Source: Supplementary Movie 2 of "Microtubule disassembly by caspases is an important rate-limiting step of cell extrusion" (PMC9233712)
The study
The authors film the Drosophila pupal notum, a single-layer epithelium on the back of the thorax, where many cells along the midline die and are expelled from the layer (extrusion). They ask how caspases, the proteases that drive apoptosis, and the cytoskeleton control this.

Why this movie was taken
It is part of the basic description of normal extrusion. It shows a midline region containing a cell that is extruded. The cells carry sqh-GFP, the myosin regulatory light chain fused to GFP, which reports non-muscle myosin II (grey, brighter where there is more). No drug or light activation is described; the genotype table gives about 20 h after pupal formation. Single panel, a local projection of confocal planes near the cell apices. 181 frames; the interval is not stated for this movie, and the printed clock reads 00:00 on both first and last frames, so it cannot be used for timing. The paper says one extrusion lasts about 30 min. Scale bar 5 µm.

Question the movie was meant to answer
How do the amount and distribution of myosin II in a cell and its neighbours relate to the cell's change in apical size during extrusion?

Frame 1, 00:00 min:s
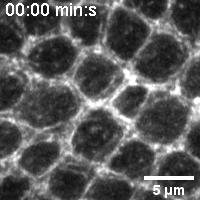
The pupal notum is a single sheet of epithelial cells, joined near their apices by adherens junctions that anchor a contractile belt of actin and myosin II. Myosin in this belt pulls along the junctions, while a second pool across the apical surface can pull the cortex inward. A cell keeps its apical area when these forces balance its neighbours' pull and its own resistance to compression. Along the midline, many cells activate caspases, shrink apically and leave the layer while their neighbours close over them. Sqh-GFP reports where myosin II sits, though not the tension it produces. The movie asks whether shrinkage follows a rise in myosin, a shift in its distribution, or neither, in which case lost resistance might matter more.

At this moment the sheet is intact: myosin outlines every cell and is sparse and patchy over most apical surfaces. One cell near the centre is only about 3 µm across, against roughly 5 µm for many neighbours, so it is probably the one to be extruded and may already be constricting. Its myosin is uneven, dense along two borders and at nearby vertices but thin against its large neighbour, with no closed ring. At shared borders, either cell could own that myosin.

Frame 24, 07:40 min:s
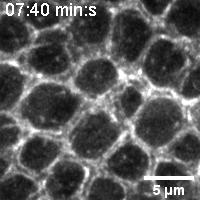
The small central cell has made one fast, reversible apical contraction, driven most plausibly by a burst of myosin at its borders. It first widens until about 4:00. Between 4:00 and 5:20 dense Sqh-GFP foci then build at its vertices and along most of its borders, and its dark interior halves to under 2 µm wide. Traced along the myosin crests it shares with neighbours, its apex drops from about 13.5 to 9 µm² in 80 s. This fits border myosin pulling on the junctions, although either cell at a border could own it.

The burst does not hold. From about 6:20 the foci loosen, and myosin spreads as a patchy meshwork beside the dark interior; by 7:40 the outline including that meshwork is back to about 15 µm². The meshwork is probably this cell's own medial cortex, so the 2 µm dark interior now understates its apex. The small cell is therefore wider again, not steadily collapsing, and the border with the large neighbour stayed too thin to complete a ring.

The upper-left neighbour also carried an apical myosin web that cleared by about 6 min, so such pulses do not mark a cell for extrusion. The clock advances 20 s per frame and can be used for timing.

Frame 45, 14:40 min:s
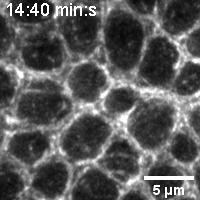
The small cell's medial myosin web peaks and disperses, while its apex contracts only modestly, from about 15 to 12 µm² between border crests. At 07:40 the web filled one side of the cell; by 10:00 it crossed most of the apex, and by 11:20 it had largely cleared. The dark interior then reopened to about 3 by 2.4 µm, even though the outline including the web had been nearer 3.8 by 3 µm at the web's peak. The dark interior thus follows where medial myosin lies more than how wide the apex is, and net shrinkage is small: the cell remains at least as wide as at the start.

As the web clears, myosin borders more of the cell's perimeter, most strongly around 11:20, but patchily. The dense patch at the upper vertex then weakens, while the one beside the large neighbour persists. This suggests shifting local pulls, not a steadily tightening ring, although who owns the border myosin remains unresolved.

The large neighbour stays near 5 µm across, and a cell below develops striped medial myosin, again showing that such webs are not specific to extrusion.

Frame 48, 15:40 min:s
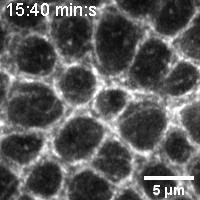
The small cell appears to be starting a second round of medial myosin assembly. From about 15:20, a diffuse Sqh-GFP web spreads over the half of its apex away from the large neighbour, leaving a myosin-poor region only about 1.8 µm across. Its outline, including the web, is still roughly 3 by 2.6 µm, so the web explains most of the apparent narrowing. Coming about 4 min after the first web cleared, this suggests pulsed actomyosin assembly, though no matching step of constriction is visible yet.

Border myosin changes as the web forms. The dense patch at the vertex beside the large neighbour, which had persisted until now, shrinks and disperses, leaving a thinner line along their shared border. Myosin could be moving from junction to medial cortex, but local disassembly and fresh recruitment would look the same. The border signal remains uneven, without a closing ring.

The large neighbour keeps its size while forming faint arcs of cortical myosin near the shared border.

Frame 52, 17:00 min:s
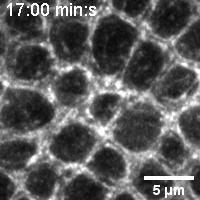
The second medial web in the small cell proves short-lived and produces no lasting constriction. It thins from about 16:00 and has mostly cleared by 16:40, leaving the apex still about 3 µm long. The outline is no smaller than at 15:40, so the narrow dark interior then was myosin overlying the apex rather than lost area. By 17:00 a small new patch forms on the opposite side, beside the large neighbour, so assembly is shifting around the cortex.

Meanwhile myosin concentrates at the borders. The border with the large neighbour sharpens into a straight line, and a compact focus builds at the nearby lower vertex from about 16:40. The cell's corner tapers toward that focus, probably under local junctional tension, although several cells meet there and any could own the myosin. The cell is therefore changing shape more than area, with no closed ring. The large neighbour keeps its size while its apical myosin becomes more diffuse.

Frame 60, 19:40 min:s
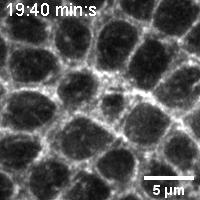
The small cell now goes through a third round of medial myosin assembly, again without lasting constriction. The patch beside the large neighbour grows into a web that crosses much of the apex by 18:20, then thins. Afterwards the dark interior is only about 2.1 by 2.5 µm, against about 3 µm at 17:00, but the area between the myosin crests of its borders is unchanged at about 12 µm². The narrowing is therefore mostly apex hidden under cortical myosin: a strand crosses its upper part, and a small dark gap beyond that strand is probably more of the same apex.

Border myosin stays uneven. The short dense bar against the large neighbour loosens by 19:20, while thick bundles form mainly beyond the cell: along the large neighbour's far upper border, and along the lower-left neighbour's edge to the shared vertex. They resemble cables spanning several cells rather than a closing ring.

The lower-left neighbour tapers toward that vertex as it and the upper-left cell widen, probably taking up space. The large neighbour no longer keeps its size, shrinking to about 4.5 by 4.1 µm, so contraction is not confined to the small cell.

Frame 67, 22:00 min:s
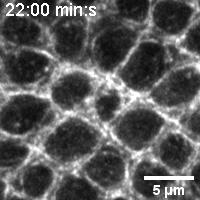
The small cell completes a fourth round of medial myosin assembly, again without clear lasting constriction. The web crosses its apex by 20:20 to 20:40, then clears from about 21:20, and the myosin-poor interior reopens to roughly 2.4 by 3 µm. As the strand across its upper part thins, the dark gap beyond it reconnects with the interior, which supports that gap having been part of the same apex.

The cell ends up tapered toward its lower vertex, so its shape is changing more than its area. The compact focus there spreads into parallel strands between the lower-left and large neighbours, which may be each cell's own junctional cortex. The lower-left neighbour's pointed corner rounds off, consistent with a changed local pull.

Above the small cell, the multicellular cable is most continuous around 20:00 to 20:40, then breaks into patches; no closed ring forms. The large neighbour widens again to about 4.9 µm as its apical myosin thins, so its contraction was reversible. The cell below gains apical arcs, again showing that such pulses are not specific to extrusion.

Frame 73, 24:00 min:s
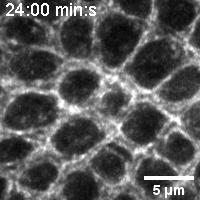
The small cell enters a fifth round of medial myosin assembly, and this one is more uniform. After about 22:40, Sqh-GFP spreads as a fine haze over the whole apex rather than a web crossing from one side. The haze has not cleared by 24:00, while neighbouring apices stay dark, so a focus shift affecting the whole field is unlikely. The visible interior is about 2.4 µm across and rounder, because the corner that tapered toward the lower vertex has withdrawn. That fits more even cortical tension, or less local pull at that corner. Lasting area loss remains unproven because myosin still obscures the edge.

Border myosin lines mainly the upper half of the cell, most clearly around 23:20 to 23:40; the rest is diffuse, so no closed ring forms. Meanwhile a strong focus builds where the upper-left and lower-left neighbours meet. The lower-left neighbour and the large neighbour both narrow, the latter to about 4.4 µm with a corner drawn toward the lower vertex, so contraction is still shared among cells.

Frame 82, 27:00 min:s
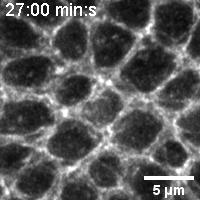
The small cell does not follow its fifth myosin round with constriction; its apex reopens. The haze thins by 24:40, leaving an interior about 3 µm across, and after 26:00 the visible apex widens to nearly 3.9 by 3.5 µm. The rounder, smaller outline at 24:00 was therefore reversible and partly hidden under myosin. By 27:00 a new diffuse web covers the half away from the large neighbour, so medial myosin coexists with a wider apex; its amount alone does not predict shrinkage.

Border myosin reorganizes too: a short dense bar against the large neighbour at 26:00 thins into a line linking foci at the upper and lower vertices, still without a closed ring.

The large neighbour's interior narrows to about 3.5 µm at 25:20, beside dense myosin along its lower edge and a web facing the small cell, then reopens to about 4.8 µm. The upper-left neighbour narrows as the small cell widens, which suggests that neighbours trade area through shifting pulls. Extrusion has not visibly begun.

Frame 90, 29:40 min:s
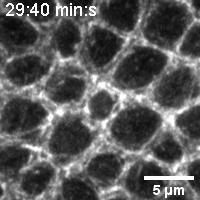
The small cell loses apical area quickly, and this time the loss follows the clearing of its medial web. The web covers half the apex at 27:00 and is still patchy at 28:00; by 28:40 it has thinned to an even haze and the visible apex is only about 2.5 by 3.2 µm, against 3.9 by 3.5 µm before. The apex then rounds up and holds near 2.5 by 3 µm. Its edge is now clearer, so this is better evidence of real constriction than earlier narrowings, though those reversed.

Myosin now lines nearly the whole perimeter, the closest to a ring so far, but unevenly, with dense foci at vertices. Beside the large neighbour, two strands separate around a dark gap, probably each cell's own cortex. If so, the inner strand belongs to the small cell, and its junctions may lie slightly outside the visible apex.

The upper-left neighbour widens to about 4 µm despite carrying apical myosin arcs, and the large neighbour clears its apical myosin and reaches about 5 µm. Both probably take up the released space. Extrusion may be starting, but is not yet certain.

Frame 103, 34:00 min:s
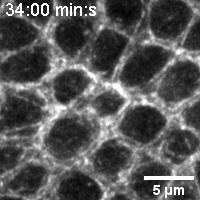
The small cell holds its reduced apex but does not constrict further, so a steady collapse has not begun. Another medial myosin round fills it with patches by about 31:00 and leaves only about 2 µm of interior visible at 32:00. As these thin, the interior reopens to roughly 3.1 by 2.4 µm, close to its 29:40 area but now elongated toward the large neighbour. A grey mesh on the opposite side could be its own covered apex or neighbouring cortex, so its true edge there is uncertain.

Its near-ring has not matured: from about 32:00 myosin concentrates into a dense bar on the upper border and a line facing the large neighbour, while the opposite side stays diffuse. This local reinforcement may reshape the cell more than close it.

The large neighbour shrinks to about 4.7 by 3.9 µm despite a nearly clear apex, whereas the small cell below it widens while carrying medial strands. Medial myosin and area change again part company, perhaps because junctional pulls and neighbours also contribute.

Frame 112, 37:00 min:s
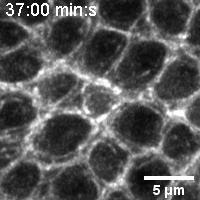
The small cell now builds its most complete myosin border yet, without clear constriction. From about 35:00 its apex fills with an even Sqh-GFP haze: the signal at its centre rises by more than half within about a minute and stays up to 37:00, while the large neighbour's apex stays dark. By 36:00 a beaded line appears on the side away from the large neighbour, sharpening by 37:00. It joins the upper bar and the line and focus facing the large neighbour into a nearly closed but uneven outline, enclosing roughly 3 by 3 µm.

Beyond the new line lies a grey wedge between the two left neighbours. At 35:00 it looked continuous with the small cell, so the line could be myosin assembling across that cell's own apex, inside its junctions. Alternatively, it marks the junction with a neighbour that owns the wedge. If the wedge is the small cell's own, its apex is larger than I measured.

The lower-left neighbour elongates as its apex clears, while the upper-left one narrows and gains haze. A thick cable spans the upper-left and small cells' upper borders, so tension may be shared between cells.

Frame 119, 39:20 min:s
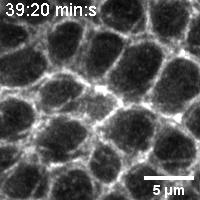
The small cell loses part of the nearly closed myosin outline it had at 37:00, again without clear constriction, but its medial haze no longer clears. The beaded line on its left holds until about 38:00, then thins by 39:00 to faint beads, so its haze looks almost continuous with the wedge between the two left neighbours. Either a junction there has lost most of its myosin, or the line was a transient band across the cell's own apex; the apex is thus about 3 µm long without the wedge and up to 5 µm with it. Only a junction marker could settle this.

The haze has lasted since about 35:00, longer than earlier webs, which came and went within a few minutes. Elsewhere myosin concentrates in a compact upper focus, a bright vertex and a straight line facing the large neighbour. These join a cable running past several cells, so tension is probably shared along it rather than closing around one cell.

The lower-left neighbour and the cell below narrow, while the cell beyond the large neighbour widens to about 4 µm. The large neighbour keeps its size, so area is still being exchanged without visible extrusion.

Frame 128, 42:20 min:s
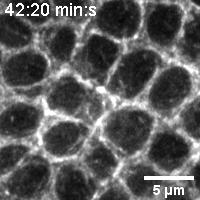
The small cell now loses apical area in earnest, while the upper-left neighbour advances into the space. Between its border crests the apex falls from about 10 µm² to about 6.5 µm², mostly between 39:40 and 41:20, and its hazy interior narrows to about 2 by 2.5 µm, though bright myosin on its right side blurs that edge.

The line separating the dark wedge from the upper-left neighbour straightens by 40:20, breaks from 40:40 and is almost gone by 42:00, joining the wedge to that neighbour. It was therefore probably a transient myosin bundle across the neighbour's own apex, and the wedge most likely belongs to that neighbour. The beaded edge beside the wedge, visible again from 39:40, is then the small cell's junction with it.

The small cell's haze breaks into patches and strands but does not clear. Myosin persists at its upper focus and along the border facing the large neighbour, without closing a ring. Elsewhere, thick myosin builds between the two left neighbours from about 41:00 and the lower-left one contracts and rounds. Local pulls and the small cell's weakening resistance could both contribute to its constriction; this movie does not report resistance.

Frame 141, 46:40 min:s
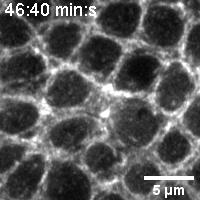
The small cell has probably entered sustained constriction, with neighbours closing around it. Its visible interior shrinks to little more than 1 µm across by 43:40, then fills with myosin, and the area between its border crests is down to about 4 µm². Bright medial clusters appear from 44:20, recur through 46:00 and disperse into haze by 46:40. This myosin again hides the junctions, but the dense foci above and below the cell also approach, from about 3.3 to 2.6 µm apart, supporting real loss of area.

Myosin is concentrating at points rather than forming a closed ring. The line facing the large neighbour breaks up, leaving a compact lower focus, while the upper focus stays joined to a cable that straightens along the large neighbour's upper border. Local junctional and medial pulls could both contribute, although ownership of the foci is unresolved.

The lower-left neighbour extends toward the lower focus and the upper-left one widens slightly. The large neighbour's visible apex lengthens toward the cable, from about 4.2 µm at 45:00 to 5 µm at 46:00, so it too is probably taking up space as the small cell's apex closes.

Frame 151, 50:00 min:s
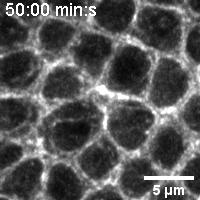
The small cell's apex is now closing as the lower-left neighbour spreads beneath it. Only a hazy remnant about 1.5 µm across lies beneath the upper myosin focus, with a thin, uneven rim rather than a dense closed ring. Extrusion is probably in its late phase, though this apical projection cannot show the cell body leaving.

The compact lower focus loosens from about 47:40, loses about half its bright area by 49:20 and is drawn out into a straight border between the lower-left and large neighbours, bright by 50:00. Their contact has apparently lengthened into the small cell's former position, as expected when neighbours seal the gap. The lower-left neighbour's visible apex grows to roughly 6 by 5 µm, but much of this is the clearing of a hazy band that already lay between the two left neighbours. The small cell had only about 4 µm² left to give at 44 to 46 min, so the neighbour is mostly recovering from its own contraction. An incomplete myosin strand crosses its apex; it is probably this neighbour's own cortex, although a remnant of the old border is possible.

The upper focus and its cable persist, so tension probably still bears on the remnant from that side. The upper-left neighbour shrinks slightly and the large one, which stayed wide until about 48:00, narrows again, so closure is asymmetric.

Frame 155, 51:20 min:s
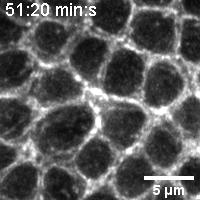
The small cell's apex is nearly closed. The hazy remnant shrinks from about 1.5 µm to a wedge roughly 1 µm across, pinched between the upper focus and the lower-left neighbour's border. Myosin flanks the remnant on two sides: a beaded line builds along its left edge by 50:40 and continues into the bright contact between the lower-left and large neighbours. The side facing the large neighbour stays diffuse, so even now no closed ring is visible. Closure is probably finishing through local pulls by the remnant, its neighbours or both.

The strand across the lower-left neighbour fades by 51:20 while its outer border persists, making it more likely to be that cell's own cortical myosin than an old junction.

The cable now extends through new foci along the upper-left neighbour's upper border, as that cell's corner tapers toward the remnant. The large neighbour narrows slightly and carries arcs beneath the cable, so tension probably still spans several cells.

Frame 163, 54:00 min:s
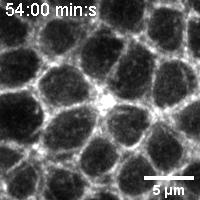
The small cell's apex collapses into a point, the clearest terminal constriction so far. At 52:20 to 52:40 myosin curves around a dim gap less than 1 µm across, an incomplete, ring-like hook formed by the upper focus and a new focus beneath it. These merge from 53:00, and by 53:40 a solid, intensely bright Sqh-GFP patch almost 2 µm across has replaced the gap. Strong myosin accumulation therefore comes at the end, after most area is lost. Fresh recruitment, compaction of existing myosin and the meeting of neighbours' cortices could all contribute. Closure of the apex is not proof that the cell body has left.

Neighbouring borders now converge on the patch. The bright line between the lower-left and large neighbours fades, so pull is probably focusing on the closing point. The upper-left neighbour clears and widens to about 4.9 by 4.1 µm, while the lower-left one, which had taken most of the space, narrows to about 5.2 µm. The large neighbour rounds up with medial arcs, so area is still being shared out.

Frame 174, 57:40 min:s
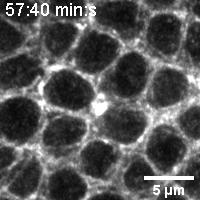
The closed apex compacts further and stays as a dense myosin knot. The Sqh-GFP patch rounds up from almost 2 µm to about 1.5 µm across by 55:20, then changes little in size, with no gap reopening; a small separate focus sits just above it by 57:40. The knot could be the small cell's last apical remnant, cortex of the neighbours meeting there, or both, and its saturated signal hides whether myosin is still accumulating.

Around it, the neighbours rearrange. The upper-left neighbour clears its apical myosin and stretches toward the knot, reaching about 5.6 µm by 56:00 before easing back slightly. The cell above the large neighbour points a corner toward it, then fills that corner with haze. The lower-left neighbour withdraws to about 4.3 µm, so its earlier gain was temporary.

The cable along the large neighbour's upper border becomes diffuse by 57:00, and that cell widens slightly, so pull on this side is probably relaxing. Release of the cell body remains unseen.

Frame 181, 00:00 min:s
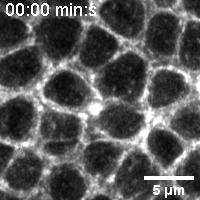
The closed apex stays shut as the myosin knot compacts slightly, from roughly 1.6 to 1.3 µm across by 60:00 (the clock has wrapped to 00:00). Its signal remains saturated, so dispersal or further recruitment cannot be judged, and the cell body's departure remains unseen.

The neighbours keep adjusting. The cell above the large neighbour clears the haze from its corner and its visible apex broadens to nearly 5 µm, while its border with the upper-left neighbour sharpens into a bright line ending at the knot. A myosin bundle spans the lower-left neighbour, probably in its own cortex. Farther away, dense foci build from 59:20 as a cell beyond the large neighbour contracts modestly with a clear apex, so strong border myosin is not specific to extrusion.

Overall, repeated myosin pulses accompanied reversible changes in an apex of about 9 to 16 µm², and net closure ran from about 40 to 54 min without a dense closed ring until the last moments. Transient pulses therefore predicted lasting shrinkage poorly, but the medial myosin that rose at 35 min and never cleared did come before it. Lost resistance and neighbours' pull may also contribute, and this movie cannot test either.

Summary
The notum is a sheet in which cells pull on one another through junctional and medial myosin II while each resists compression. From 00:00 to about 39 min the small cell's apex, traced along the myosin crests it shares with neighbours, fluctuated between about 9 and 16 µm² and ended where it began, near 11 µm². A burst of border myosin came with a fast contraction at 4:00-5:20, which fully reversed by 7:40. Medial webs then formed and cleared every few minutes. The apex widened to about 16 µm² near 27 min, shrank to 11 by 30 min and held. From about 35 min its medial myosin rose and stopped clearing, and from about 40 min the apex constricted persistently: about 6.5 µm² at 42 min, 4 at 44-46 min, a hazy remnant about 1.5 µm across at 50:00, closed by 54 min. Myosin gathered at vertices and along a cable spanning several cells. A dense knot remained at 60 min, when the clock had wrapped to 00:00. Neighbours contracted and widened in turn and probably sealed the gap, but the projection does not show the cell body leaving.

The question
The movie answers it partly. Transient myosin did not predict lasting shrinkage: the border burst at 4:40-5:20 matched a contraction that reversed, webs came and went at 10:00, 15:40 and 20:20-20:40, and one coexisted with a wide apex at 27:00. Neighbours pulsed too, without leaving. Border myosin was nearly complete at 37:00, yet no clear constriction followed at once. Sustained shrinkage, about 40-54 min, instead followed about 5 min of medial myosin that stayed raised in this cell while most neighbouring apices stayed darker, and went with foci above and below the cell (46:40). An incomplete hook appeared only at 52:20, and the strongest accumulation followed most of the area loss (53:40). In cultured epithelia too, neighbours' cables can be discontinuous during apoptotic extrusion (PMC7810754). This is one cell. Without a junction marker, medial myosin hides the edge and border myosin cannot be assigned, and as the apex shrinks the two pools merge. Lost resistance is compatible but untested.

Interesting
1. Reversible pulses gave way to lasting constriction after about 40 min, some 5 min after medial myosin stopped clearing. In larval abdominal cells, early pulses need not reduce apical area and later ones ratchet (PMC7132776); a similar switch, or lost ability to recover area, may act here. The persistent haze is clear, its role is a guess. Filming a junction marker, Sqh and a caspase sensor together, then aligning many cells on closure, would test this.

2. A myosin cable ran past several cells and ended at foci beside the closing apex (46:40-51:20). Tension shared across cells may help close it asymmetrically. The pattern is clear, but its mechanical role is a guess. Laser cuts of the cable, compared with cuts of other borders, would test whether closure slows.

3. The myosin knot persisted for at least 6 min after closure, while the lower-left neighbour lost its earlier gain. The knot could be a retained apical remnant or neighbours' cortex securing a new vertex. Persistence is certain, origin unknown. Mosaic Sqh-GFP, with the dying cell or its neighbours unlabelled, plus deeper confocal planes, would show whose myosin it is and when the body leaves.

